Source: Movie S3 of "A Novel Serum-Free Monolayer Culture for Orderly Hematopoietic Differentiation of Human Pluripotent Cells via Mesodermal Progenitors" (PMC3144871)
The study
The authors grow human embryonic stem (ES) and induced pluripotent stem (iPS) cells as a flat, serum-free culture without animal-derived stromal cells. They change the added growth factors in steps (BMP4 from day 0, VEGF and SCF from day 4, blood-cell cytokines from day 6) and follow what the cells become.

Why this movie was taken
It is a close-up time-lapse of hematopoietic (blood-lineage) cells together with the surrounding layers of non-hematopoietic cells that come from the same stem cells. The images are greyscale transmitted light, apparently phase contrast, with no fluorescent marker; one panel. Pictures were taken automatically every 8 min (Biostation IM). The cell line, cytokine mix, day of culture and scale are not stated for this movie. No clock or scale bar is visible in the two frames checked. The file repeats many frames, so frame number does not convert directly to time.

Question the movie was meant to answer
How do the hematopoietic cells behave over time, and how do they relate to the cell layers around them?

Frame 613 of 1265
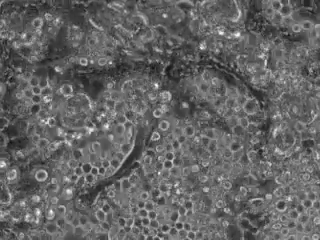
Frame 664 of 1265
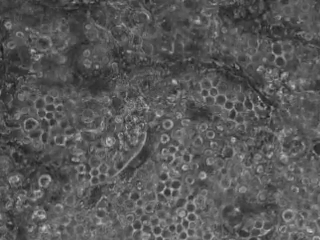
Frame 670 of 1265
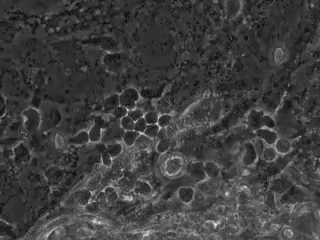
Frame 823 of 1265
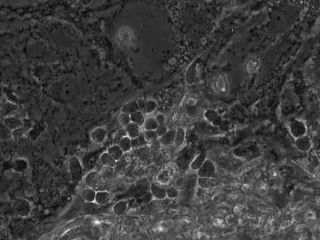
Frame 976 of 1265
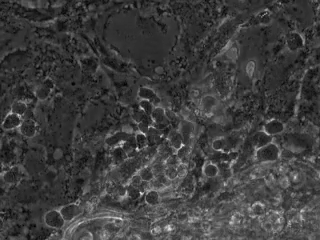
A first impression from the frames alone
The apparent division site already held a reversible trio, which weakens the mitosis reading. Seen: the cell is alone at 817, in a tight group with at least two smaller dark cells at 823, alone and round at 851 and 885, and replaced by a trio at 920. My notes read the 892-907 change as probable mitosis. Inference: two processes may share this spot, with cells that dock against the large cell and then leave, followed by either a real division plus a neighbour or a second docking visit. The 823 group is visually similar to the 920 trio, so lineage counts made from single pictures here could mistake visits for births. If docking is real, the large cell may be a contact hub such as a macrophage, which is a guess.

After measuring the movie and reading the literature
Passing cells visit a cell before it divides
In one spot of a human stem-cell-derived blood culture, small crawling cells press against a large round cell and leave again, and about two hours later that cell rounds up and probably splits in two beside another cell, so two look-alike three-cell pictures have different origins.

This is one cell in one movie. No marker allows a spindle, furrow, adhesion or cell type to be tested, and Movies S1 and S2 are too coarse to show a repeat.

The first reader compared stills and saw a large round cell alone, then in a trio, then alone, then replaced by a trio. Every distinct picture can be recovered from the file, and followed picture by picture the two trios have different causes.

The first is a visit. At 814 the cell is alone. In 7 of 7 pictures from 820 to 844 one or more smaller cells press against it and shift around it, and by 847 they are gone. The large cell's area stays at 280-301 square pixels, so it did not bud or split. Flat shared faces suggest contact in one plane; adhesion is not shown.

The second is probably a division. The ring area falls from 299 to about 185 and the interior brightens, the usual sign of mitotic rounding (PMC6414815). At 904 the rim is closed while a dark body with its own wall lies below it; none of 14 earlier pictures is as extreme at that site. At 907 two equal cells hold the parent's position, with the third body beneath. The pair is 1.3 times the rounded parent, as in one reference division (1.15-1.3) and in geometry (1.26); the trio is 2.1 times, against 1.44 for three daughters.

Some measurements go the other way. Against the parent before rounding, the trio is 1.36 and the pair 0.83, which suits a three-way split. All three bodies are similar in size, and the trio's centre is almost as close to the parent's as the pair's. The third body was not tracked to its origin. I therefore give two daughters plus a neighbour 75% and three daughters about 12%.

The warning about stills is right for this site, but the headline is not: the early trio does not weaken the mitosis reading. The hub idea gains no support. Both other isolated cells examined are also visited, and a rough count, which misses some contacts, finds no excess here.

The source paper says only that blood cells move actively and form colonies; its Fig. 3a day-30 close-up appears to show this field with the cell single. Misassignment among touching motile cells is a known hazard (PMC11809811). Contact before division is documented in zebrafish (PMC9524573), and one unlabelled event does not extend it. Interest is low.

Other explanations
1. Three-way division: about 12%. For: three similar cells appear in one picture; trio 1.36 times the interphase parent; centroid close to the parent. Against: a body outside a closed rim one picture earlier (0 of 14 baseline pictures as extreme), and 2.1 times the rounded parent.

2. Second trio is a visit with no division: about 8%. Against: the large cell is gone at 907 and two equal smaller cells replace it. Exit of the large cell and entry of three others within one interval would be needed.

3. Large cell is a contact hub or macrophage: about 4%. For: repeated visits and large size. Against: 2 of 2 other isolated cells examined are also visited. An automated count of dark bodies 9-19 px away was 0.84 per picture, against 1.67 at other cells and 1.76 at random sites. That detector misses visible contacts (0 at 820), so it shows no excess but cannot prove absence.

4. Neighbours crossing at another depth: about 8%. Against: flat shared faces with single bright seams at 820, 832, 835, 838. The 886 overlap may be such a crossing. Single-plane phase contrast cannot settle adhesion.

5. Splice, repeat or codec artefact: <2%.

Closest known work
Nearest, PMC9524573 (opened, passages): zebrafish macrophages contact blood stem cells for up to 45 min, and about 81% of stem-cell divisions fall within 30 min of contact. Same: contact, then division. Differs: labelled, counted and perturbed there; here one unlabelled event in human culture with no excess of contacts shown. What is left as new is only this single unlabelled example, in which visit and division can be told apart picture by picture.

PMC11809811, DeepKymoTracker (opened, passages): motile, touching and occluding cells corrupt lineage trees. Same caution; T cells.

PMC6414815 (opened, passages): phase halo and rounding mark mitosis; two or three daughters scored by outline. Same signs; cancer lines.

PMC9519589 (opened, passages): human blood progenitor time-lapse with manually corrected tracking; no visit-versus-birth case in the passages read.

PMC4110749 (opened, passages): contact favours division of human ES cells; different cells.

PMC3144871 (source, opened): motility and colony growth only.

PMC5575028 (abstract only): tripolar mitosis in human embryos; bears on rival 1.

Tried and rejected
Automated contact counting: no excess at the large cell, but it misses visible contacts. First ring detector: no output. Faster version: target ranked 28th of 674, so it is not specific; its hits led to 1 usable reference division of 3 candidate sites viewed closely (712-754 too crowded, 1204-1243 a visit). Watershed areas leaked at 895 and 898 and for some neighbours, so rounding was taken from radial profiles. Centroid geometry does not separate two from three daughters. Absolute size not computed: no scale bar, and Fig. 3a not registered.

